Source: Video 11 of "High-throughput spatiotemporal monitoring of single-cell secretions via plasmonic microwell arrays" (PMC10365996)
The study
The authors load single cells into open PDMS microwells (nominally 200 µm in diameter) on a gold film perforated with nanoholes. The surface carries protein A/G, which captures antibody (IgG). The same transmitted near-infrared light gives an optical image of the cell and, after processing, a separate map of antibody bound around it.

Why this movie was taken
It belongs to the experiments following secretion and cell shape before and after division. The cells are mouse hybridoma cells (anti-CD45.1), unlabelled. This file is the optical view of the daughter cells after a mother cell's division; the secretion map is a separate video. Greyscale, one panel, one circular microwell. The yellow line is the cell boundary drawn by a machine-learning (random forest) tracker, not a stain. The printed clock runs from 0 to 320 min over 33 frames, about 10 min apart; how its zero relates to the moment of division is not stated. No scale bar.

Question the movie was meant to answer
How do the position, shape and outline of the daughter cells behave over time, while their secretion is measured in parallel?

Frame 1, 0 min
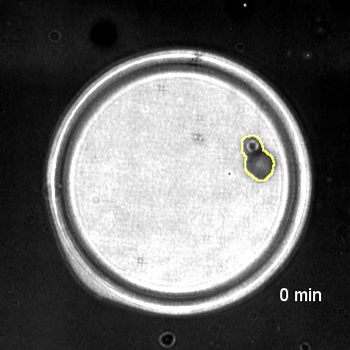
A hybridoma is a B cell fused to a myeloma cell: it divides indefinitely and, plasma-cell-like, sends one antibody, here anti-CD45.1 IgG, through the ER and Golgi and out by exocytosis. Protein A/G on the well floor holds released IgG near its source, so a daughter's position and contact area with the floor should shape the secretion map recorded in parallel. This optical view shows only the cells, by how they scatter, absorb and refract light; it cannot show antibody. The experiment asks how the daughters move and change shape after division, which tells whether changes in the antibody map could come from displacement rather than altered output.

At 0 min the daughters sit in contact close to the well wall, joined at a waist and enclosed by one tracked outline, so the tracker is treating them as a single object. Division has evidently produced two bodies, but whether a cytoplasmic bridge still links them or they merely adhere cannot be resolved. They look unequal: one is broad and fairly uniform, the other smaller with a pale ring around a dark core. A rounded cell lying out of focus can throw such rings by refraction and diffraction, so the ring need not mark a nucleus or vacuole. The smaller one is probably rounder or sits higher, though unequal division or a shrunken, ailing cell is also possible. Later spreading, separation or persistent rounding would help to distinguish these.

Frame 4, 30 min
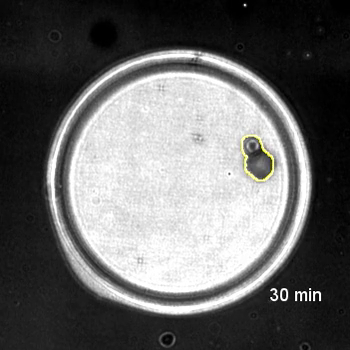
The daughters stay put: over 30 min the pair keeps its place near the wall, its waist and its unequal look, and the slight jitter in the outline is no larger than tracker noise between neighbouring frames. Neither cell visibly spreads, crawls or pulls away. Hybridomas generally grip surfaces weakly, so this stillness probably reflects little traction on the floor plus adhesion, or a lingering bridge, between the daughters.

The smaller daughter keeps its pale ring and dark core, so this is not a brief rounding that reverses within half an hour. It also shows no blebbing or fragmentation, which gives no support to active apoptosis, although a cell that had already died could look equally steady.

With the source stationary, any change in the antibody map over this interval would be hard to blank out as cell movement alone; secretion itself cannot be judged from this view.

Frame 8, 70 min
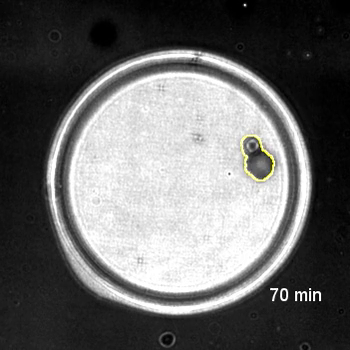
The daughters remain settled: over another 40 min they neither separate nor spread, and the waist, the broad cell and the smaller ringed cell all keep their places, with outline changes no larger than frame-to-frame tracker jitter.

Weak grip, my earlier explanation, accounts for the lack of crawling but not for such steadiness, since a loosely resting pair could drift or rotate. Some anchorage is therefore likely. One guess is that antibody displayed on the hybridoma surface binds protein A/G on the floor; IgG-secreting mouse hybridomas can carry membrane IgG [PMC4552657]. Nonspecific sticking, or simply still medium, would look the same.

In many cultured mammalian cells, post-mitotic rounding relaxes and the cytoplasmic bridge is cut within an hour or a few; in HeLa cells the membrane cut came about three hours after furrowing on average [PMC10908825]. A bridge could therefore still be present here. The smaller cell's unchanged look over 70 min makes brief post-mitotic rounding less likely, though the unknown time of division limits this. Lasting height, small size or lost viability all remain possible.

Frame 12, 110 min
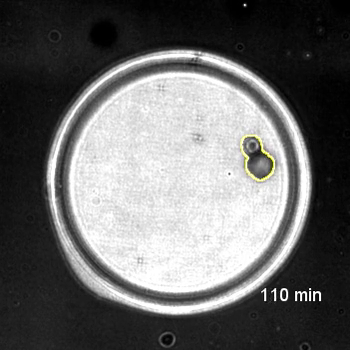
The broad daughter begins to change while the pair keeps its place beside the wall. Between 70 and 110 min its middle brightens steadily and the pale area moves toward the wall side, while its margin draws in slightly on the side away from the wall. The pair's outlined footprint at 110 min is about 2% smaller than during the first 70 min, a small loss but larger than the spread among those earlier frames. The floor marks and the smaller daughter's pale ring and dark core look the same, so a shift of focus or lighting over the whole field is unlikely.

The broad cell could be starting to round up, as tension in its cortical actomyosin makes it taller and lessens its floor contact, or its nucleus and organelles could be shifting. One or two frames cannot decide; persistence would.

This is not growth: hybridomas typically take most of a day to double, so healthy growth over 40 min would enlarge the footprint by only a few per cent, and the change is in the other direction. Exocytosis could continue without altering shape, because endocytosis generally retrieves the added membrane. The antibody source is still almost fixed, and nothing here shows whether either daughter is secreting, or whether the smaller one is alive.

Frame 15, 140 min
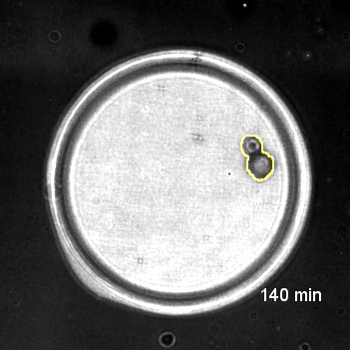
The broad daughter rounds in slightly and changes internally, while the pair stays beside the wall, joined at the waist. Its footprint drops at 120 min to about 6% below its size over the first 70 min and stays there at 130 and 140 min, so this is no longer frame-to-frame jitter. Over the same half hour its middle grows paler inside a darker rim, with small bright patches by 140 min. The smaller daughter and the marks on the well floor keep their look and position, so a focus or lighting shift affecting the whole field is unlikely to explain it.

Rounding fits both signs: tension in the cortical actomyosin would draw the margin in and make the cell taller and more lens-like. In other cells, partial loss of floor adhesion can itself trigger such actomyosin-driven rounding [PMC10165398]. The patchiness suggests that the nucleus or organelles are shifting too, and a small change of height at this one cell could sharpen the contrast. Neither myosin nor floor contact is reported here, so the cause is a guess.

The antibody source has not travelled, but the broad cell probably covers slightly less floor. That could expose binding sites at its edge without any change in secretion.

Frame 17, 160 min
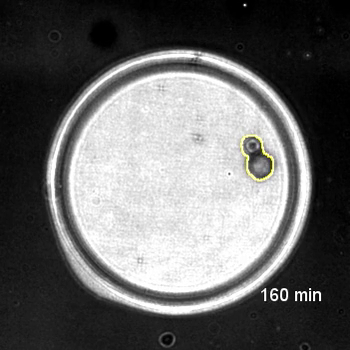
The broad daughter stays contracted and its interior is being rearranged. Over these 20 min its footprint holds at about 6% below its early size, and its middle remains as pale as at 140 min. The bright patches inside it do not stay put: they shift from the wall side toward the opposite side by 160 min, while the smaller daughter's ring hardly changes. A focus change of the whole field would have altered both cells, so this activity probably belongs to the broad cell.

The contraction was therefore not a brief fluctuation, but it has stopped progressing. If rising cortical tension were still pulling the cell into a taller ball, the footprint should keep shrinking. A cell that has rounded a little and then held its shape fits better, with its nucleus, vesicles or other organelles moving inside. Such internal movement suggests living cytoplasm in the broad daughter, though this view cannot name the structures, and slight tilting of the cell could also move bright patches.

The smaller daughter keeps its pale ring and dark core, leaving its viability unresolved. The pair as a whole still has not moved.

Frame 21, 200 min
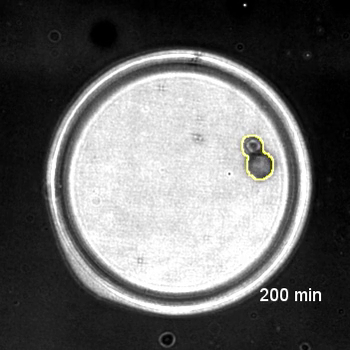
The broad daughter calms after its bright phase but does not return to its starting state. Its pale centre dims abruptly between 160 and 170 min and then settles, still somewhat paler than at 0 min, while its footprint stays about 6% below its early size. The brightness thus fell without the cell spreading again, so the bright patches were not simply a readout of rounding. An internal rearrangement of nucleus or organelles, which ran its course while the cell stayed drawn in, fits better; a small change of height or tilt remains possible.

The smaller daughter now begins to shift. From about 170 min its pale ring creeps toward the wall, by somewhat under 1 µm at 200 min if the well is 200 µm wide, while the floor marks stay still. This could be a slow pivot about the contact with its partner, perhaps following the partner's contraction, or a change of tilt that moves the ring more than the cell. Passive settling would look the same, so the shift does not show whether this cell is alive.

Their lasting contact also limits the secretion measurement. IgG released by two touching cells would probably overlap on the protein A/G floor, and a single outline encloses both, so the total could be followed more securely than each daughter's share.

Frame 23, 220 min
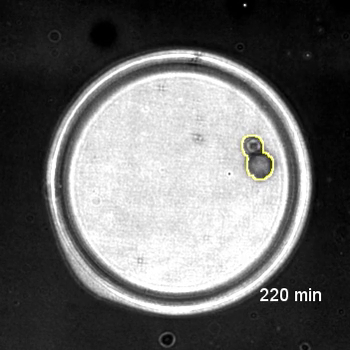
The daughters remain settled against each other beside the wall, with no spreading, crawling or separation over these 20 min. The broad cell keeps its reduced footprint and a modestly paler, mottled middle; the stronger contrast of 140–160 min has not returned. It therefore seems to have reached a steady, slightly rounder state. Small nicks in its outline come and go within tracker jitter.

The smaller daughter's ring holds the wallward position it reached by 200 min and moves hardly further. The lasting displacement argues against chance flicker, while the pause shows that the movement is slow and uneven rather than a steady crawl.

Continued contact does not require an uncut cytoplasmic bridge. Lymphoid cells in culture often stay clumped through surface adhesion molecules, so the daughters could have completed abscission and simply remained stuck together; this view cannot show which.

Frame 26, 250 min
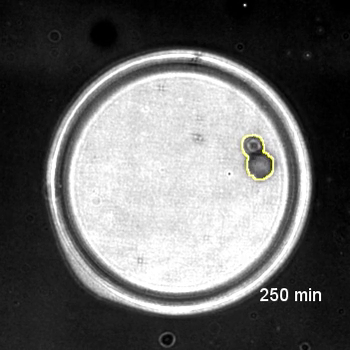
The daughters still touch at the waist beside the wall, with no spreading, crawling or separation over these 30 min. The smaller daughter's ring edges a little farther toward the wall, bringing its total shift since about 160 min to roughly 1 µm, while the broad cell stays where it is. The smaller cell is therefore slowly pivoting or tilting against its partner, at well under 1 µm per hour. The line at the waist runs slightly differently, but only by about one step of the tracked outline, so neither renewed bridging nor pulling apart is shown. The broad cell keeps its paler middle and reduced footprint.

Lack of visible enlargement is still weak evidence against growth. If these daughters are in early interphase, rebuilding mass at a typical hybridoma pace, four hours would add very roughly 15% to cell volume but only about 5% to the diameter of a rounded cell, close to the tracker's resolution. The broad cell's slight rounding would hide that further. Slow growth and arrest therefore remain hard to tell apart, especially for the smaller daughter. The antibody source is nearly fixed, while its output remains unseen in this view.

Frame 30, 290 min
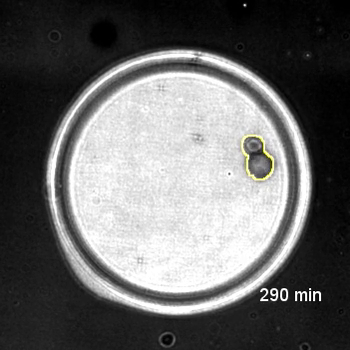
The smaller daughter continues to change slowly while the pair remains in contact beside the wall. By 290 min its ring is slightly elongated along the direction toward the wall, and paler at its core, so the ring is about a third less distinct than at the start. These changes build up over many frames, which makes flicker a poor explanation. The cell is probably tilting, changing height or becoming less spherical as it leans against its partner; spreading is not shown, since its outline has hardly enlarged. The broad cell's paler middle varies a little from frame to frame inside an unchanged, reduced footprint.

Over nearly five hours, neither daughter has blebbed, fragmented, visibly swollen or faded into the floor. In cultured lymphoid cells, apoptosis often passes through blebbing and fragmentation within a few hours, and membrane rupture usually brings swelling and paling. Either daughter starting to die within this recording is therefore less likely, but a smaller cell that was already dead or arrested at the start still fits, because slow tilting could be passive. The outlines cannot show whether either cell continues to secrete.

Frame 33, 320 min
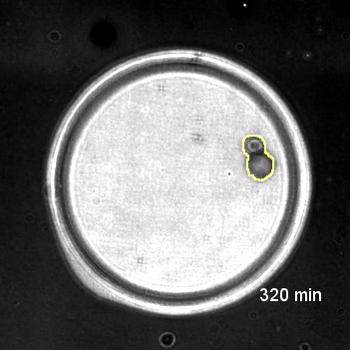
The smaller daughter leans farther toward the wall in these last 30 min, while the pair stays joined at the waist and neither cell spreads, crawls or separates. Its ring becomes a little more elongated than at 290 min, and its wall-side edge steps outward at 300 min and stays there. Since about 160 min the ring has moved roughly 2 µm, if scaled from the nominal well, while the broad cell has stayed put. The axis joining the two has thus turned by only about 5°. A slow pivot or tilt about their contact would do this; whether cortical forces or passive settling drive it cannot be seen.

Over 320 min, then, the daughters form a nearly stationary, two-lobed source whose broad member has drawn in slightly and whose smaller member has shifted slightly. Changes in the parallel antibody map are hard to attribute to large displacement, and would more probably reflect output, IgG diffusion and binding, or filling of protein A/G sites near the cells, with edge changes contributing locally. The movie leaves open whether a bridge or adhesion joins them, what anchors them, and whether the smaller one is alive; a viability dye and a membrane label could address these.

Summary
Hybridomas make IgG in the ER, pass it through the Golgi and release it by exocytosis. Protein A/G on the well floor captures it, so the daughters' position helps set where antibody binds. Neither antibody nor secretion is visible here.

From 0 to 320 min the daughters stay in contact near the wall, under one outline, without crawling, separating, blebbing or dividing. One is broad; the other is smaller, with a pale ring around a dark core from the start.

Two slow, lasting changes occur. The broad cell's middle grows paler from about 90 min and its footprint falls by about 6% by 120 min and never recovers. Its pale centre is strongest at 130–160 min, with bright patches that move about, then dims at 170 min but stays paler than at the start. From about 170 min the smaller cell's ring creeps toward the wall, by roughly 2 µm at 320 min if scaled from the nominal well, and becomes less distinct and slightly elongated. Marks on the floor do not move, so stage drift is excluded.

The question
The movie answers it partly. The pair is a two-lobed shape that never separates or travels as much as a cell width. Within it, the broad cell contracts slightly around 110–120 min and the smaller cell pivots or tilts after 170 min, so the source is nearly, not perfectly, fixed. The shared outline prevents independent tracking of each daughter, and height is not measured.

This file alone cannot link shape to secretion. In the companion map of the same pair, weak signal appears first beside the smaller cell's outer edge, and total signal rises strongly from about 110 min, as the broad cell draws in. The later halo extends well beyond both outlines, which slight edge movement cannot explain. Part of the early band on the broad cell's wall side lies at or just inside its original margin, so newly exposed floor or an edge artefact could contribute there. The shared timing is a coincidence of two signals, not proof that contraction drives release.

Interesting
Unequal daughters: the smaller cell's outline is roughly three-quarters as wide as its partner's. A companion movie shows the mother in the same well as one round cell; the pair covers about a quarter more floor, close to what two roughly spherical cells of these sizes would cover if they shared her volume. That fits unequal division without needing shrinkage, but growth, different flattening or a dead small cell are not excluded. A second daughter pair from the study also combines a broad cell with a smaller ringed one. I am confident of the difference in footprint, not its cause. Three-dimensional volume imaging from mitosis onward, with a viability dye, would test it.

Persistent contact: the daughters remain together for 320 min. Adhesion or delayed abscission could do this; contact is certain, the mechanism is not. Membrane and midbody labels, photobleaching of a cytoplasmic dye in one daughter, or adhesion-blocking antibodies would separate these.

Contraction with internal rearrangement: the broad cell draws in and its bright patches move most between 150 and 180 min, while its neighbour's ring changes far less. Slight cortical rounding followed by organelle movement fits. The broad cell of the second pair also narrows as its centre pales, which makes chance focus drift less likely. The dimming at 170 min without respreading shows that brightness does not simply follow rounding. I am fairly confident of the change and unsure of the cause. Separate segmentation of each cell, organelle labels and interference imaging of floor contact, with and without myosin inhibition, would test this.

